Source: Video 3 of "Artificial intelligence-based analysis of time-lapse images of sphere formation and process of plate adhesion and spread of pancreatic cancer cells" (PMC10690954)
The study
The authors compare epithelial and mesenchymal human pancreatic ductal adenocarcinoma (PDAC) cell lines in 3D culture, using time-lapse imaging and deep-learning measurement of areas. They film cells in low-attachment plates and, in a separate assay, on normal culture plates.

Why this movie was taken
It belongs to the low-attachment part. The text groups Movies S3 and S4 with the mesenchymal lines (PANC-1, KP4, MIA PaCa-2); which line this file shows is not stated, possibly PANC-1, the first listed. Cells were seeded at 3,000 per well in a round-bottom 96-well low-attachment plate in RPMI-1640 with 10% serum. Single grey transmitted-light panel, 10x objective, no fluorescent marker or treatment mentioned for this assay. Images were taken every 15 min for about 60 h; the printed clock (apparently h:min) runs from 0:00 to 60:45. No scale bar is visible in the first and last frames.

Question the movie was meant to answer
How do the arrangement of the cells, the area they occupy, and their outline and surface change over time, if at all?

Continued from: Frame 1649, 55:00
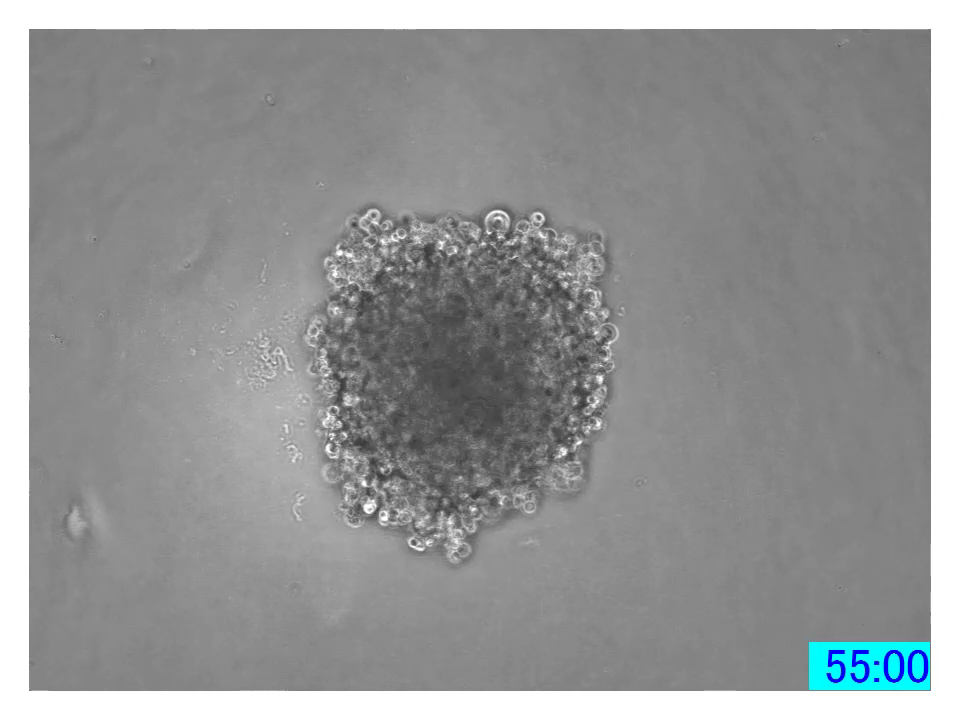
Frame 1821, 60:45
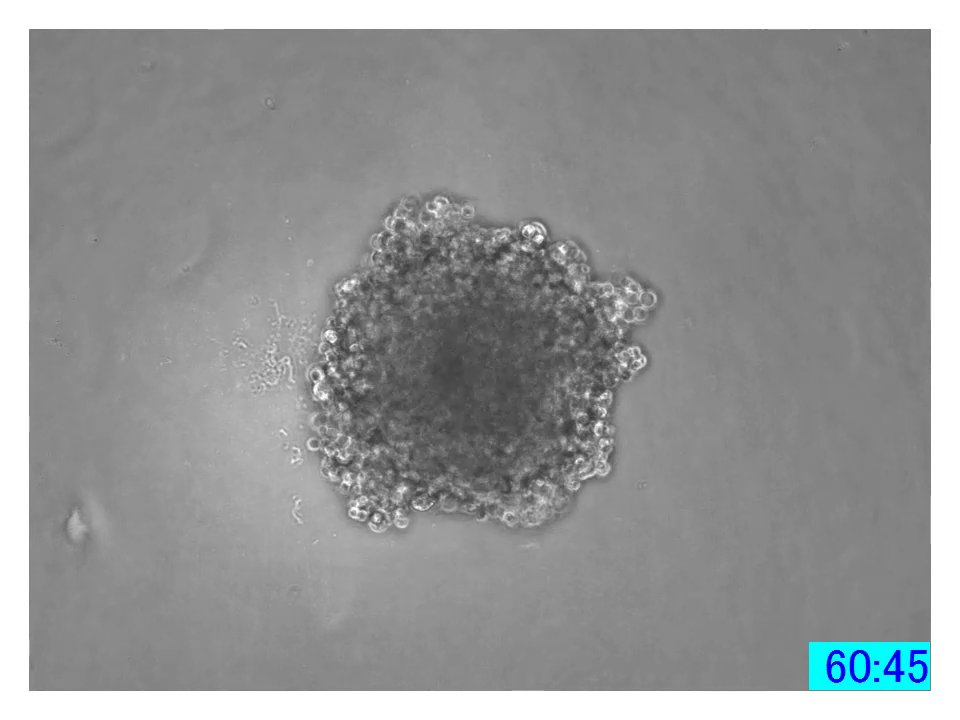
The aggregate ends the movie without sealing: its cells hold together as one body while the rim keeps exchanging contacts. Between 55:00 and about 58:00 the rim lobes shift the same way around the core, by some 15–20°. The cluster at the lower end moves partway round toward one flank, and the opposite shoulder lobe moves across the top, so the mass turns again, whether by rim traction or fluid drift. The travelling cluster stretches into a tapered lobe by 59:45, then shortens against the body by 60:45. Meanwhile the far shoulder, a broad corner at 57:45, splits into two small clusters separated by a notch, both still attached. The enlarged, ringed rim cell is still there at 58:30, about nine hours after it was first clear, which makes an ordinary mitosis very unlikely.

Projected area rises only about 2%. Over the whole movie, most shrinkage came in the first 16 hours, followed by core consolidation, fluctuating edges and, after about 30:00, a slow re-expansion that brings the area about a fifth above its minimum. These cells therefore contract and cohere, but their surface never seals into a smooth sphere, probably because rim adhesions remain weak or short-lived. Without labels, the responsible adhesion molecules stay unknown, and so does the share of division or swelling in the late growth.

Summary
Denied a substrate, these cancer cells gather, link to one another and contract into one cohesive mass, probably through actomyosin tension carried by cell–cell or secreted-matrix adhesions. At 0:00 they form a loose disc of round cells with scattered strays, nearly all of which join within 45 minutes. By 2:15 chains, holes and clefts suggest that neighbours hold and pull on each other. The sheet contracts strongly and without a real pause until about 16:00, repeatedly tearing open gaps that close again; the last interior ones are closed by 11:45. From about 13:00 darkening patches join, giving by 15:30 a dense core inside a rim of distinct cells, probably because cells stack. Contraction almost stops by about 19:00, the area stays nearly level until about 30:00, and then the mass slowly re-expands. The core darkens throughout and gradually takes up more of the body, from about two-fifths of the projected area near 24:00 to about three-fifths by 55:00, while rim lobes stretch out, are taken back and reform without obvious shedding. The mass turns or rocks as a unit. At 60:45 it is cohesive but still knobbly.

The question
The movie answers this clearly for projected area, outline and arrangement, but only partly for surface and not for depth. Area falls to roughly a third of its starting value by 8:15 and under a fifth by 24:00; the initial disc slightly exceeds the field, so these losses are minimum estimates. From a minimum near 28:00 the area then rises by about a fifth by 60:45; proliferation, cell swelling and loosening of the rim are all possible, and the movie does not separate them. Arrangement changes from a loose disc (0:00) to a lobed sheet (8:15) to a core with a rim (24:00 onward). The outline becomes more compact but never smooth, and rim cells still bulge at 60:45. This fits the grape-like spheres, with few junctions and no flat covering layer, reported for mesenchymal PDAC lines [PMC6659675]. In companion wells of this study, Movie S1 is a much tighter, rounder ball by 11:45 (about an eighth of its starting area already at 8:15), while Movie S4 stays a broad disc at over two-fifths of its starting area; the outcome therefore varies between wells, but one well per movie cannot establish line-to-line differences.

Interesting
First, the mass turns or rocks as a unit. The largest turn, core and rim together, runs from about 35:00 to 44:00 and covers very roughly 60–80°; smaller swings go back and forth before it, and one of 15–20° follows between 55:00 and 58:00. This could reflect coordinated rim motility or fluid drift. I am fairly sure of the movement, unsure of its cause. Tracking beads in the medium beside the aggregate, with and without myosin or Arp2/3 inhibition, would separate them.

Second, enlarged, clear round cells appear at the rim, some lasting hours (one from about 49:30 to 58:30). Swelling, blebbing or dying cells seem likelier than ordinary mitosis; confidence is moderate. Live annexin V, a membrane-impermeant dye and a histone reporter would distinguish these.

Third, the sheet tears and heals as it contracts, especially from 3:30 to 11:45, suggesting that tension temporarily exceeds adhesion strength. I am confident of the gaps, less so of the mechanism. Blocking N-cadherin or integrin β1, or lowering contractility with blebbistatin, while measuring gap lifetimes would test it.

